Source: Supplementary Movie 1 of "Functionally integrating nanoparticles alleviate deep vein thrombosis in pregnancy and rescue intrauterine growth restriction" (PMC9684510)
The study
The authors make nanoparticles from low molecular weight heparin carrying Tempol (an antioxidant) and linoleic acid, and test them in pregnant rats with a clot in the left iliac vein. One version, CTLH NP, also carries CREKA, a peptide chosen because it binds fibrin.

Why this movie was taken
It follows CTLH NP in a living, anaesthetised pregnant rat (gestational day 10). The left iliac vein was partly tied off (stenosis) to induce a clot. FITC-labelled human fibrinogen was injected into the tail vein at the time of surgery; Cy3-labelled CTLH NP was injected the same way after the clot had formed. This is a single merged two-photon view: green is FITC (fibrin), red should be Cy3 (nanoparticles), and yellow is where the two overlap. There are 17 frames, said to cover 0 to 4 h after nanoparticle injection; no clock or scale bar is visible in the frames checked, and the interval is not stated.

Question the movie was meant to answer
Where is the nanoparticle signal relative to the fibrin signal, and does either change over the hours after injection?

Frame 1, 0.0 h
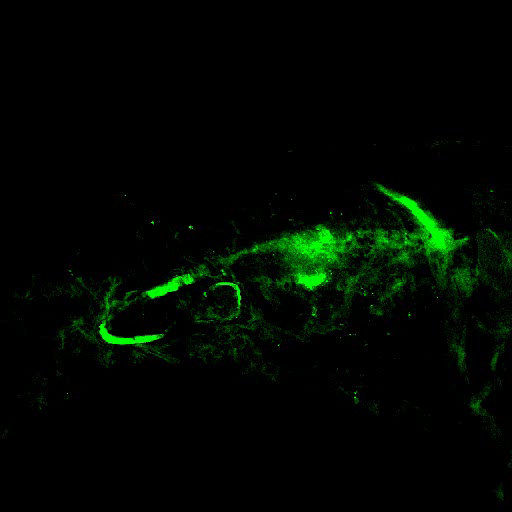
The labelled vein has already laid down dense clot material before any nanoparticle is detectable. Narrowing the iliac vein slows its flow and activates the endothelium. In other stenosis models, the endothelium then captures platelets and leukocytes, and tissue factor drives thrombin production. Thrombin turns fibrinogen into fibrin, which polymerises into a mesh and is cross-linked by factor XIII. Pregnancy favours this by raising clotting factors and damping fibrinolysis. FITC-fibrinogen, given at surgery, can be built into that mesh as it grows.

Here FITC is concentrated in elongated, sharply edged bands and in a compact mass beside a more diffuse cloud, with fainter strands around them. The densest parts are probably fibrin, but the label cannot separate polymer from soluble or leaked fibrinogen, and the thin, smooth curves could be vessel wall or autofluorescent suture. The patchiness may also mean that the optical plane cuts only parts of the vein.

No Cy3 is visible, so CTLH NP has not yet accumulated detectably. The test is whether CREKA makes circulating particles settle on this fibrin, bringing heparin, which boosts antithrombin, and Tempol, which scavenges oxidants, to the clot, and whether the fibrin signal then changes.

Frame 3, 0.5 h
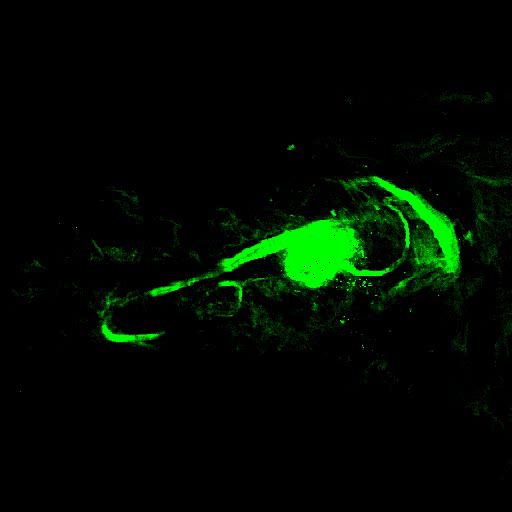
The clot may be adding fibrin, but this interval cannot establish growth. FITC changed little at first, then the compact mass and neighbouring cloud appeared as one saturated body, continuous with a thickened band along the probable vein. Fibrinogen still circulating could feed such growth, since thrombin promotes its own production and slow flow keeps it near the clot. However, a smooth loop joined to the mass came into view in the same step, the far curved band lengthened, and background strands were replaced across the tissue. Such a widespread change more probably means that the optical plane now cuts a thicker part of the same clot. The loop's even width suits suture or vessel wall better than growing fibrin.

CTLH NP is still undetectable on the FITC-labelled material. Restricted flow probably limits delivery, or too few particles have bound for Cy3 to show. The brighter FITC therefore cannot be tied to nanoparticle action, and it gives no sign of clot dissolution.

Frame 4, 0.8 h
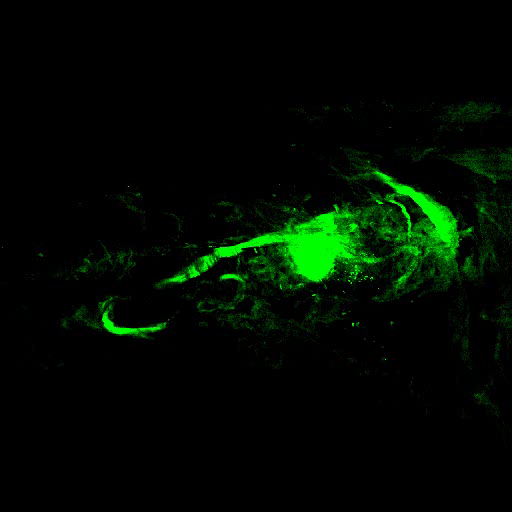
The clot has probably not lost fibrin, although its saturated FITC core now looks smaller. The broad mass has drawn in to a compact core with a patchier upper edge. At the same step, the smooth loop lost most of its lower arc, the band along the probable vein shifted and gained cross-striations, and faint fibrous tissue brightened around the clot and beyond the far curved band. Plasmin could erode fibrin, but it would not explain new tissue signal appearing at a distance. A shift in tissue depth, perhaps from breathing or muscle relaxation, explains all of these changes better. This reversal also weakens the idea that the clot grew by 0.5 h.

The striations may be folds in the wall or clot, or movement during scanning.

CTLH NP still shows no detectable Cy3 on the fibrin, so nothing links the smaller core to treatment. Heparin would in any case mainly limit new fibrin formation, because it does not itself dissolve existing polymer.

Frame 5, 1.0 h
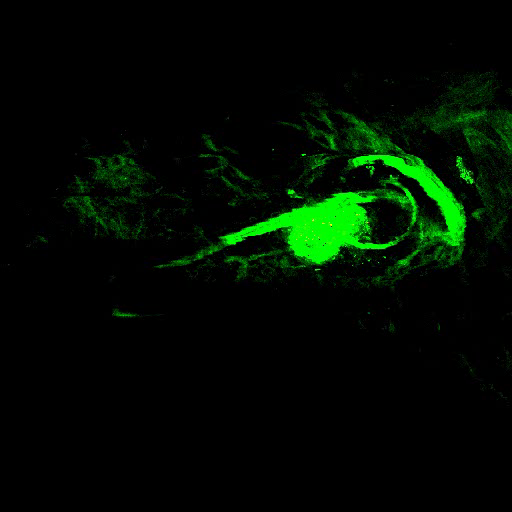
CTLH NP may now be starting to collect on the clot: the first few Cy3 specks overlap FITC inside the dense mass. They are scattered through its interior and absent from the equally saturated far curved band. CREKA on circulating particles probably binds fibrin, or fibronectin associated with it, once residual flow and diffusion bring them into the mesh. Sparse points would suit early, patchy capture, but phagocytes holding particles or particles simply trapped in pores would look similar. FITC bleed-through is also possible, because saturation hides how bright the core really is; lasting, spreading Cy3 would argue against a few noisy pixels.

The fibrin has not clearly grown. The mass broadened, but the smooth loop regained its lower arc, the far band thickened and the separate curved strand away from the mass nearly vanished. These opposite changes again fit a shifted tissue plane, and the loop's return confirms that it was hidden at 0.8 h rather than dissolved.

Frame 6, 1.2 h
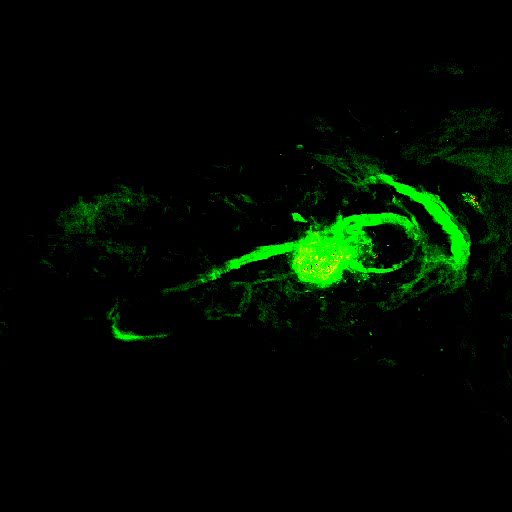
CTLH NP is now probably accumulating in the clot. The few Cy3 specks at 1.0 h have become dense speckling through most of the compact mass, which weakens the idea that they were noise. CREKA bound to fibrin or its associated fibronectin could hold particles as residual flow delivers more, although passive trapping or uptake by phagocytes would also concentrate them. The vein band, loop and far curved band remain largely free of Cy3 despite saturated FITC. Those structures may be suture, wall or fibrin that blood reaches poorly.

Capture is not confined to the mass: Cy3 also appears in a small FITC-positive patch beyond the far band, perhaps leaked or cell-held particles. Isolated Cy3 points beside the mass argue against bleed-through as the only source.

Fibrin loss is not established. The mass narrowed while the loop's upper arc thickened and surrounding tissue moved, so a new plane may also have exposed a part of the clot already carrying particles.

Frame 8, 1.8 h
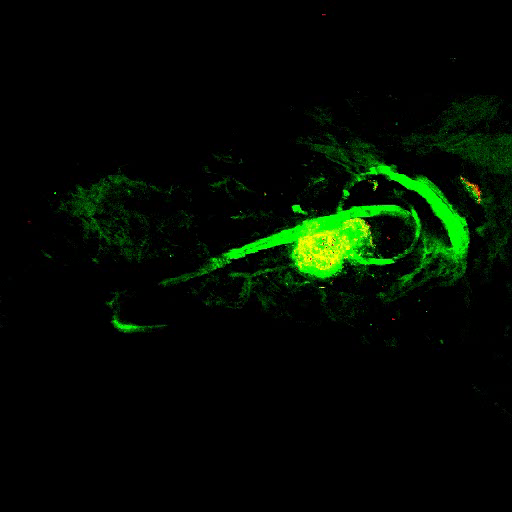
CTLH NP keeps building up in the clot mass. At 1.5 h Cy3 overlap strengthened in the side lobe and the part next to the long band, while the opposite part lost speckles and its FITC dimmed in small patches. By 1.8 h FITC had filled those patches again and Cy3 had spread through most of the mass. A fibrin gap that opens and closes within 15 minutes suits a cell-rich pocket or pore passing through the optical plane better than lysis. Continued CREKA capture from residual flow probably drives the overall rise in Cy3, though the uneven path suggests plane shifts contribute. Particles diffusing in from outside should mark the rim first, yet one edge remains FITC-only; flow may reach the interior through channels, or that edge may be denser.

The band I called the probable vein now looks more like suture or vessel wall: it runs unbroken across the mass into the smooth loop and stays free of Cy3.

Beyond the far band, the small patch now carries Cy3 about as strong as its FITC, which bleed-through cannot explain because far brighter FITC elsewhere shows no Cy3. Phagocytes or leaky tissue may be retaining particles there, so capture is not purely fibrin-driven. The mass is strongly FITC-positive again, giving no clear sign of fibrin loss.

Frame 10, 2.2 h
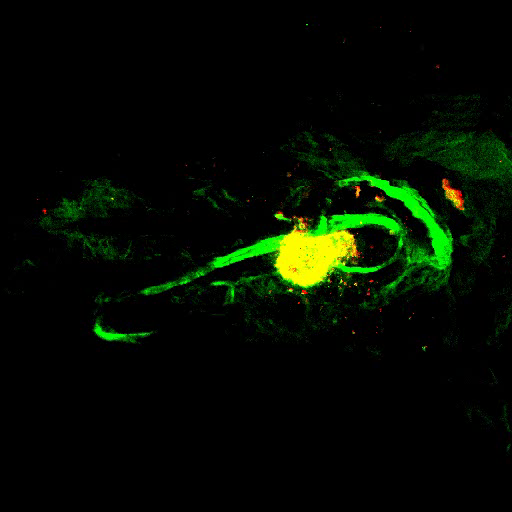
CTLH NP now appears to fill the clot mass, including the edge that held only FITC at 1.8 h, so that edge was not a lasting barrier. The rise was not smooth: at 2.0 h Cy3 was strong beside the long band and in the side lobe but weak beyond a straight cut across the mass, and FITC dropped into dim patches beyond the same cut. Both labels falling together, then returning by 2.2 h, points to tissue moving during the scan rather than particles leaving or fibrin dissolving. One small dim spot remains, where FITC also dipped at 1.5 h, so it may be a real pocket in the clot.

CREKA retention of newly delivered particles probably contributes, but Cy3 at least doubled from 1.8 to 2.2 h both in the mass and in the outer patch beyond the far band. Such a shared rise could reflect more particles reaching the region or higher Cy3 detection, so it cannot be credited to fibrin binding alone.

The far curved band and loop stay almost free of Cy3 despite intense FITC, so particles prefer the mass, through either fibrin access or composition. Particles also gather elsewhere: Cy3 specks now surround the mass and small deposits lie between loop and far band. Leakage from inflamed vessels and uptake by phagocytes could explain these. FITC is saturated again across most of the mass, so fibrin loss is still not evident.

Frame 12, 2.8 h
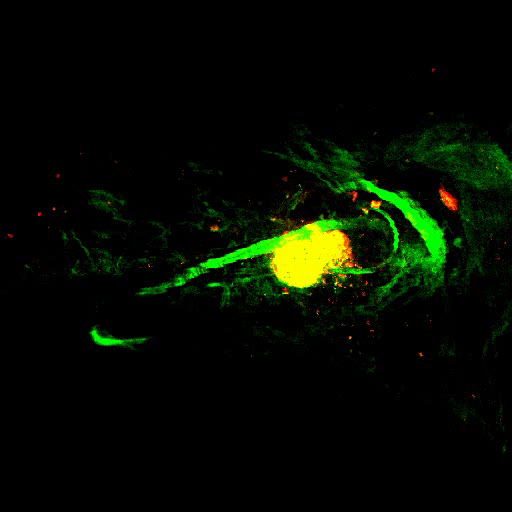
CTLH NP is now being held in the clot: Cy3 overlap still fills the mass and side lobe and survives tissue shifts that change the structures around it. Stable retention suits CREKA binding to fibrin or particles trapped in the mesh, but with both labels saturated, further loading or slow release would not show.

The side lobe's free edge has a broader Cy3-rich fringe than at 2.2 h. Particles may be collecting where fibrin is sparse, or fibrin may be thinning there. The loop's lower arc disappeared and partly returned, so a plane shift is at least as likely, and the compact mass shows no clear fibrin loss.

The far band, which I called almost free of Cy3, has gained faint overlap in two stretches of its inner side since 2.5 h. The long band also carries weaker Cy3 where it crosses the mass, so neither structure excludes particles completely. Slight binding or particles lying against the surface could produce this; bleed-through is less likely, because the rest of the equally saturated far band stays clear.

The outer patch has lost FITC relative to Cy3. If phagocytes hold it, acidic compartments could quench FITC while sparing Cy3, but this is a guess.

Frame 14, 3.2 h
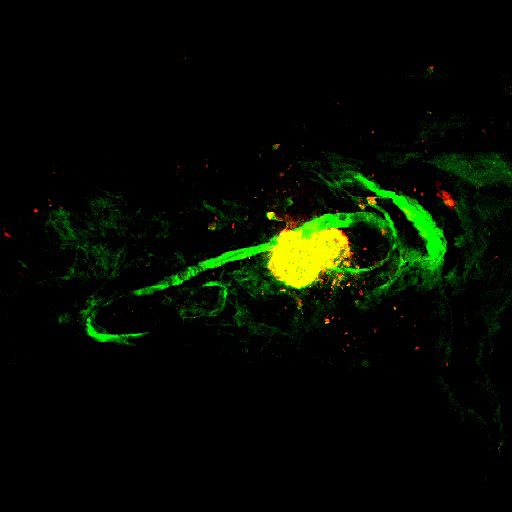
The clot is still holding CTLH NP, with Cy3 overlap filling the mass and most of the side lobe. Lasting retention fits CREKA binding or trapping in the mesh, but saturation still hides any slow gain or release.

The side lobe probably did not lose fibrin. At 3.0 h its free edge became broadly Cy3-rich with weaker FITC, but by 3.2 h strong overlap had returned and the fringe was narrow again. The loop faded and came back in step, so a tissue shift explains both, and the thinning I raised at 2.8 h is now less likely.

The far band keeps its faint Cy3 in the same two stretches of its inner side, through the same tissue shift. That persistence suits a small, stable deposit on or beside the band rather than noise, while most of the band stays clear. The long band again crosses the mass edge with little Cy3, so its weak overlap at 2.8 h may have come from clot lying just above or below it; suture or wall remains a better reading than particle-accessible fibrin.

Around the clot, several small bodies carry both labels. Phagocytes holding particles and fibrinogen could produce this, though small clot fragments could too. The outer patch is smaller but still mainly Cy3.

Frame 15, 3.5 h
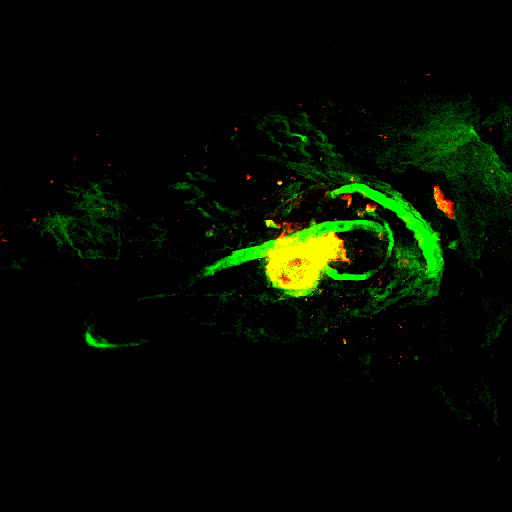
The clot still retains CTLH NP, but FITC is no longer uniformly saturated inside it. Two small patches in the mass have dimmed, with FITC falling further than Cy3. Plasmin opening the mesh locally while particles stay bound could produce this, but this is not a new kind of change. The smaller patch lies where FITC dipped at 1.5 h, recovered by 1.8 h and dipped again at 2.0 h, so it is probably a fixed pore or cell-rich pocket that returns when the tissue comes back to a similar plane. The larger patch, nearer the middle of the mass, has no equally clear forerunner and is the better candidate for fibrin loss.

A plane shift remains likely for both, because in this same step the loop's lower arc thickened, the long band shortened and new fibrous tissue appeared beyond the far band.

A FITC-rich lower rim with little Cy3 is exposed again, as at 1.5 and 1.8 h, so particles have not filled every part of the clot. The side lobe has narrowed to a ragged, Cy3-rich edge, probably through the same shift.

The outer patch is larger and has regained some FITC, which weakens my 2.8 h guess of acidic quenching. The long and far bands remain largely free of Cy3.

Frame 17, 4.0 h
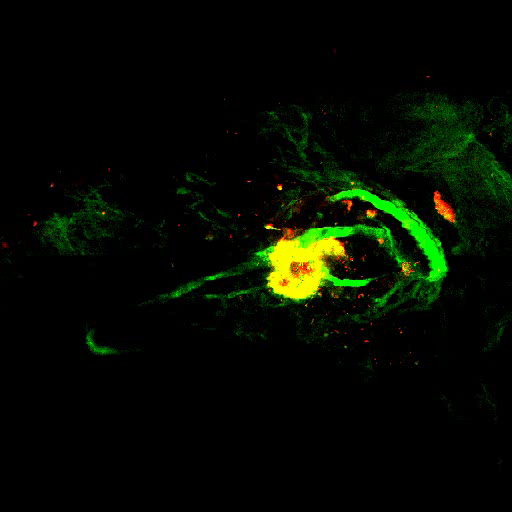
The clot still holds CTLH NP and may be losing fibrin at one place inside it. The larger, central dim patch darkened and spread by 3.8 h and stayed so at 4.0 h, with FITC well below its surroundings and Cy3 speckling still present. FITC there fell much more than Cy3, as expected if plasmin opened the mesh while particles stayed behind, but a pocket of cells that had taken up particles would look similar. The smaller patch behaves differently: it partly refilled at 3.8 h and dimmed again at 4.0 h, which further supports a fixed pocket seen through shifting planes. Uniform FITC bleaching would not by itself confine the loss to these patches, although saturation would hide moderate fading elsewhere.

A tissue shift still confounds even the central patch: in the same steps the long band frayed into thin strands and the loop opened on the side facing the far band. The fraying makes my suture reading of the long band less secure; it may be wall or fibrous tissue.

The FITC-rich lower rim has given way to overlap, through further loading or the new plane. Cy3-bearing deposits persist outside the clot, including a newly strong one between loop and far band. Over 4 h, CTLH NP clearly gathers in the main clot, but selective fibrin binding and treatment-driven lysis remain unproven.

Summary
In this stenosis model, slow flow and activated endothelium are expected to drive thrombin production. Thrombin converts fibrinogen, including the FITC-labelled fraction, into fibrin mesh. CTLH NP should reach that mesh through residual flow and bind it through CREKA, which is reported to bind fibrin-fibronectin complexes [PMC6620859], bringing heparin to support antithrombin and Tempol to scavenge oxidants.

At 0.0 h, FITC marked dense material, probably fibrin in the compact mass, with no detectable Cy3. The mass looked larger by 0.5 h, but surrounding tissue changed with it, so clot growth is unproven. Sparse Cy3 specks appeared within the mass at 1.0 h, became dense speckling by 1.2 h, spread through most of it by 1.8 h, fell back in part at 2.0 h as the tissue moved, and appeared to fill it by 2.2 h. The clot then retained particles to 4.0 h, while Cy3 deposits multiplied outside it until about 3.0 h. FITC dimmed in small patches inside the mass at 1.5 and 2.0 h, largely recovered, and dimmed again in two patches from 3.5 h. One patch lies where the early dips occurred and is probably a fixed pocket; the central one is newer and widened to 3.8 h. Local lysis is possible there, but shifting tissue planes and saturated signal prevent firm conclusions about fibrin amount or loading rate.

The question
The movie answers partly. The location is clear: Cy3 is concentrated in the FITC-positive mass (1.8, 3.2 and 4.0 h), but not exclusively. Other intensely FITC-positive structures stay mostly free of it, and deposits lie outside the clot. Cy3 changes over time, from undetectable (0.0 h) through sparse specks (1.0 h) to broad overlap (2.2–3.2 h). From 1.8 to 2.2 h it at least doubled in both the mass and the patch beyond the far band, so part of the rise may be general delivery or detection. FITC also varies, but mostly in step with tissue shifts; only the central dim patch at 3.5–4.0 h hints at local fibrin loss.

In the companion movie of a FeCl3-induced clot, Cy3 also appears late, at about 1.5 h. There it is strongest on a small FITC-positive strip, while the largest FITC-positive body fills more slowly. Late, uneven loading is therefore not peculiar to this clot. Without particles lacking CREKA, an untreated clot or depth stacks, the movie cannot show that CREKA causes the retention or that treatment dissolves fibrin.

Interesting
The far curved band and loop remain largely Cy3-free despite strong FITC, apart from two faint Cy3 stretches on the far band from 2.5 h. They may be suture, autofluorescent wall, or fibrin that particles cannot reach. The near-exclusion is fairly certain, its cause is not. Imaging without FITC-fibrinogen, collagen second-harmonic imaging and fibrin immunostaining would separate these.

The patch beyond the far band carried FITC at 1.0 h, before showing clear Cy3, and was mainly Cy3-positive from 2.2 h. Phagocytes that had already taken up fibrinogen, or a leaky tissue pocket, could retain particles there. Confidence in the accumulation is high, in a cellular cause low. Macrophage and neutrophil labels, a vascular tracer and untargeted particles would test it.

The dim patches lie inside the mass rather than at its rim. The recurring one is probably a pore or cell-rich pocket; for the central one, internal lysis is possible, and I hold it with low confidence. Unsaturated, motion-corrected depth stacks with and without a plasmin inhibitor, followed by histology of the same clot, would distinguish them.

